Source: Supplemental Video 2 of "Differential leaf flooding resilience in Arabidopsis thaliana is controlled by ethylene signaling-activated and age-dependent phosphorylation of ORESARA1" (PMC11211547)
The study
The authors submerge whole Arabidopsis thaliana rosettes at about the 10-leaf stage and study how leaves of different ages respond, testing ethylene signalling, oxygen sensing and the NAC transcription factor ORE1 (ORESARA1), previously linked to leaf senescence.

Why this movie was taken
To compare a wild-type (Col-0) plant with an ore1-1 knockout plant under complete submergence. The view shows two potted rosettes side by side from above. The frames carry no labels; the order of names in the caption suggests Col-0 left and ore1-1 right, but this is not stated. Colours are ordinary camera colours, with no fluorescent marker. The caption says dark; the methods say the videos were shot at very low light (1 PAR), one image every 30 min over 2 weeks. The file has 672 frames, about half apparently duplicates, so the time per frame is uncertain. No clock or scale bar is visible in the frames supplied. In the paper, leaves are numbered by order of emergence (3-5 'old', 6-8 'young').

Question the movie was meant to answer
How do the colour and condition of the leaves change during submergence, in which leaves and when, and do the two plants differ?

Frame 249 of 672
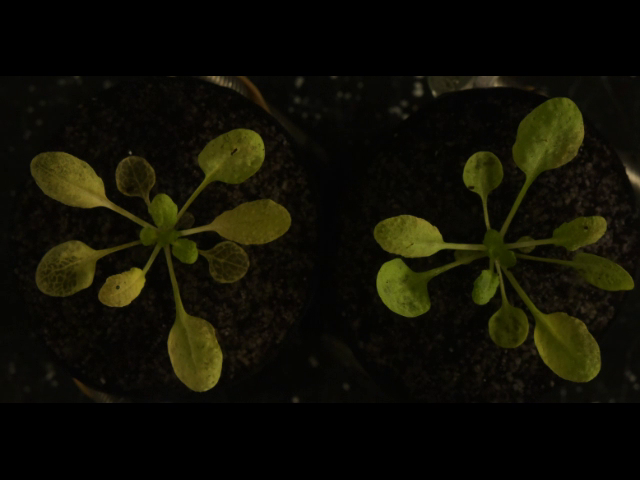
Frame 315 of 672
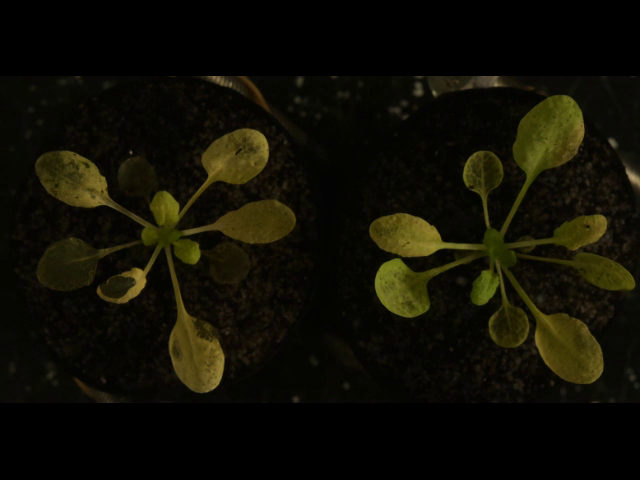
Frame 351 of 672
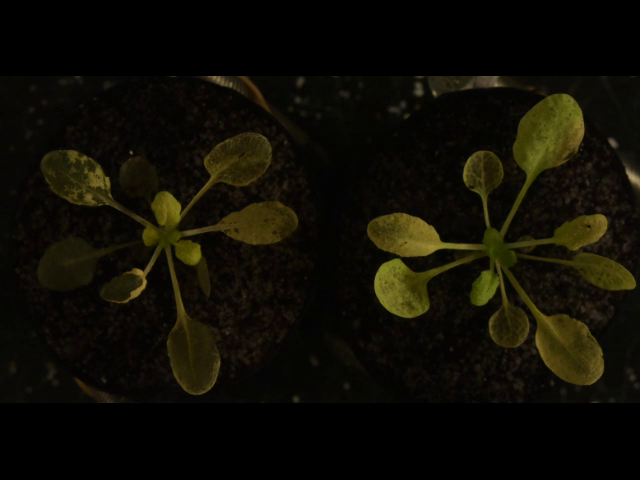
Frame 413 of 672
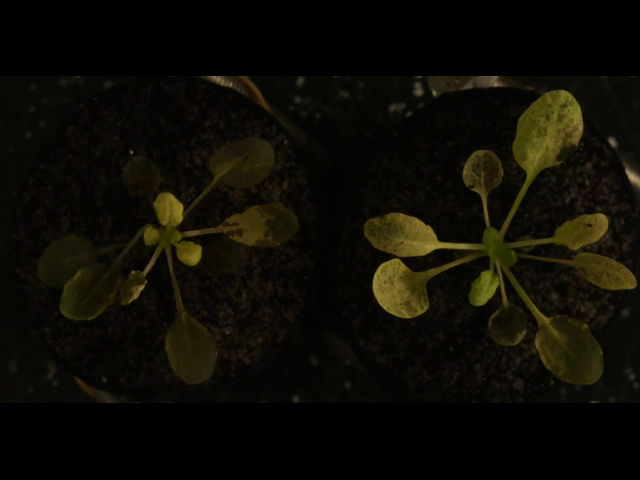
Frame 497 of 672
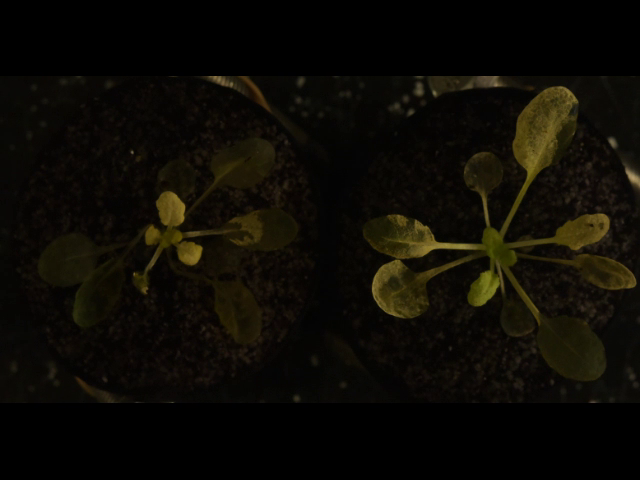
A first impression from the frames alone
The net-veined stage lasts about twice as long or more in the right plant, so a late step is slowed as well as the onset. The left plant's upper round leaf is net-veined by about 211 and almost uniformly dark by about 288-307. The right plant's upper round leaf becomes net-veined at about 288-307 but keeps visible pale veins until about 460-479. The gap between plants thus grows from roughly 80-100 frames at entry to roughly 170-190 at exit. A simple shift in start time would keep the gap constant. Inference: the genotype (if right is ore1-1), reserves or local oxygen may affect how long tissue beside the veins survives or holds gas, separately from when mesophyll first fails.

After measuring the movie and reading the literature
Slower plant's oldest leaves stay net-veined longer
In one pair of flooded Arabidopsis plants, both of the oldest leaves of the slower-dying plant (probably the ore1 mutant) kept a pale vein network about twice as long before going dark, which is more than its later start predicts, but with one plant on each side the movie cannot show that the gene is responsible.

When a flooded Arabidopsis leaf fails, tissue between the veins darkens first and leaves a pale net; later the veins fade too. The first reader said this stage lasts at least twice as long in the right plant, so a late step is slowed as well as the onset.

The missing test comes first: several plants per genotype. The paper has one mutant plant on film and its only other time-lapse is a single Col-0, so a genotype effect on this stage is untested.

The observation holds in 2 of 2 round leaves per plant. The net is plain in the crops. Dwell was 70 and 76 frames on the left, 154 and 148 on the right, and right exceeded left in every matched setting. Movement and lighting do not explain it. The lowest threshold narrows the upper-leaf difference, for a reason visible in the trace.

Does a late interval lengthen disproportionately? In this pair, yes. A delay fits worse than a stretch in 4 of 4 pairings. I first took uniform slowing to be enough, but the prediction test went against it: dwell was 1.49-1.73 times what the later entry predicts, in 4 of 4 pairings. So the descriptive half of the interpretation survives.

Its attribution does not. Among Col-0 leaves, entry predicts dwell badly too, with errors of about twofold in the opposite direction. Exit/entry ratios on the right, 1.54-1.61, lie inside the Col-0 spread of 1.34-1.74. The other movie's Col-0 leaves dwell 90 and 118 frames; the longer one equals or passes the right leaves in about a fifth of settings at the loosest threshold. Nor is slow collapse confined to veins: 5 of 6 larger right leaves took 48-130 frames to darken against 16-74 in 4 of 5 left ones, though the fifth left leaf took 146-166.

The paper already reports that ore1-1 slows leaf death, including leaves 1-2 (Fig. S7F), with less ion leakage and fewer dead leaves (Fig. 2), and shows the net stage in Col-0 (Fig. 1A). I did not find the stage timed there or in the related passages read.

I conclude that a slower final collapse in the right plant is real for this pair and most likely part of generally slower leaf death (50%); individual variation is the main rival (30%), a vein-specific ORE1 step is unlikely (12%). That right is ore1-1, and what makes tissue darken, remain inferred or untested.

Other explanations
1. Ordinary plant-to-plant or position variation, genotype contributing little to dwell (about 30%). For: 1 versus 2 plants; Col-0 medians span 70-118; deviation from the stretch prediction between Col-0 leaves (0.44-0.49) is as large as that between genotypes (1.5-1.7), and right leaves predicted from the other movie's early leaf are over-predicted (0.73-0.82); exit/entry ratio is 1.54-1.61 right, 1.34-1.74 Col-0; authors report variation in speed between experiments. Against: both right leaves exceed all four Col-0 medians; the other movie is a separate run.
2. A separate ORE1-dependent step in tissue beside the veins, or in its gas retention (about 12%). For: disproportionate dwell in 4 of 4 within-movie pairings. Against: several larger right leaves also darken slowly; no viability or gas-space data.
3. Uniform slowing of the whole programme from submergence (about 4%). I favoured this at first; the prediction test went against it in 4 of 4 within-movie pairings.
4. Pure delay (about 1%): worse than a stretch in 4 of 4.
5. Optical, lighting or movement artefact (about 3%): second leaf, registration and stable soil level speak against it.
Whether darkening is cell death, water filling gas spaces, or both is untested.

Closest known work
Nearest: PMC11211547 (source; opened). Same plants; leaf death slower in ore1-1, including leaves 1-2. New here: timing of the net-veined stage in individual leaves and that its length exceeds what the later start predicts, in one pair.
PMC13591405 (opened by keyword): same group, leaf-age-specific submergence and recovery; attributes age differences to the speed at which senescence is activated; no net-veined dwell in the passages retrieved.
PMC4106440 (opened by keyword): ore1 leaves lose chlorophyll, Fv/Fm and gain SAG12 later during ageing; no submergence, no spatial stage in those passages.
PMC4517869 (abstract opening only): EIN3 and ORE1 accelerate degreening; an earlier process.
PMC5853214 (abstract opening only): lamina versus midvein in senescing Brassica leaves; no ore1, no submergence.

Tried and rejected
My first reading, a uniform slowing of the whole programme, failed its own prediction test in 4 of 4 within-movie pairings and was demoted. Pure delay also rejected. The stretch-or-shift fit is mixed among Col-0 leaves: shift better in 2 of 3 pairs, stretch in 1 of 3, so neither is a general law. Mean brightness did not isolate the vein stage. Single-setting contrast was threshold-sensitive, hence 27 settings and four thresholds. Bright-area dwell for round leaves was unstable because the net stage straddles the 80% line (right upper 72-172, right lower 46-146; left 78-90 and 20-36), so it was used only for larger leaves. Left lower-left leaf gave implausible vein-contrast entry (75-111) and was dropped from that measure.

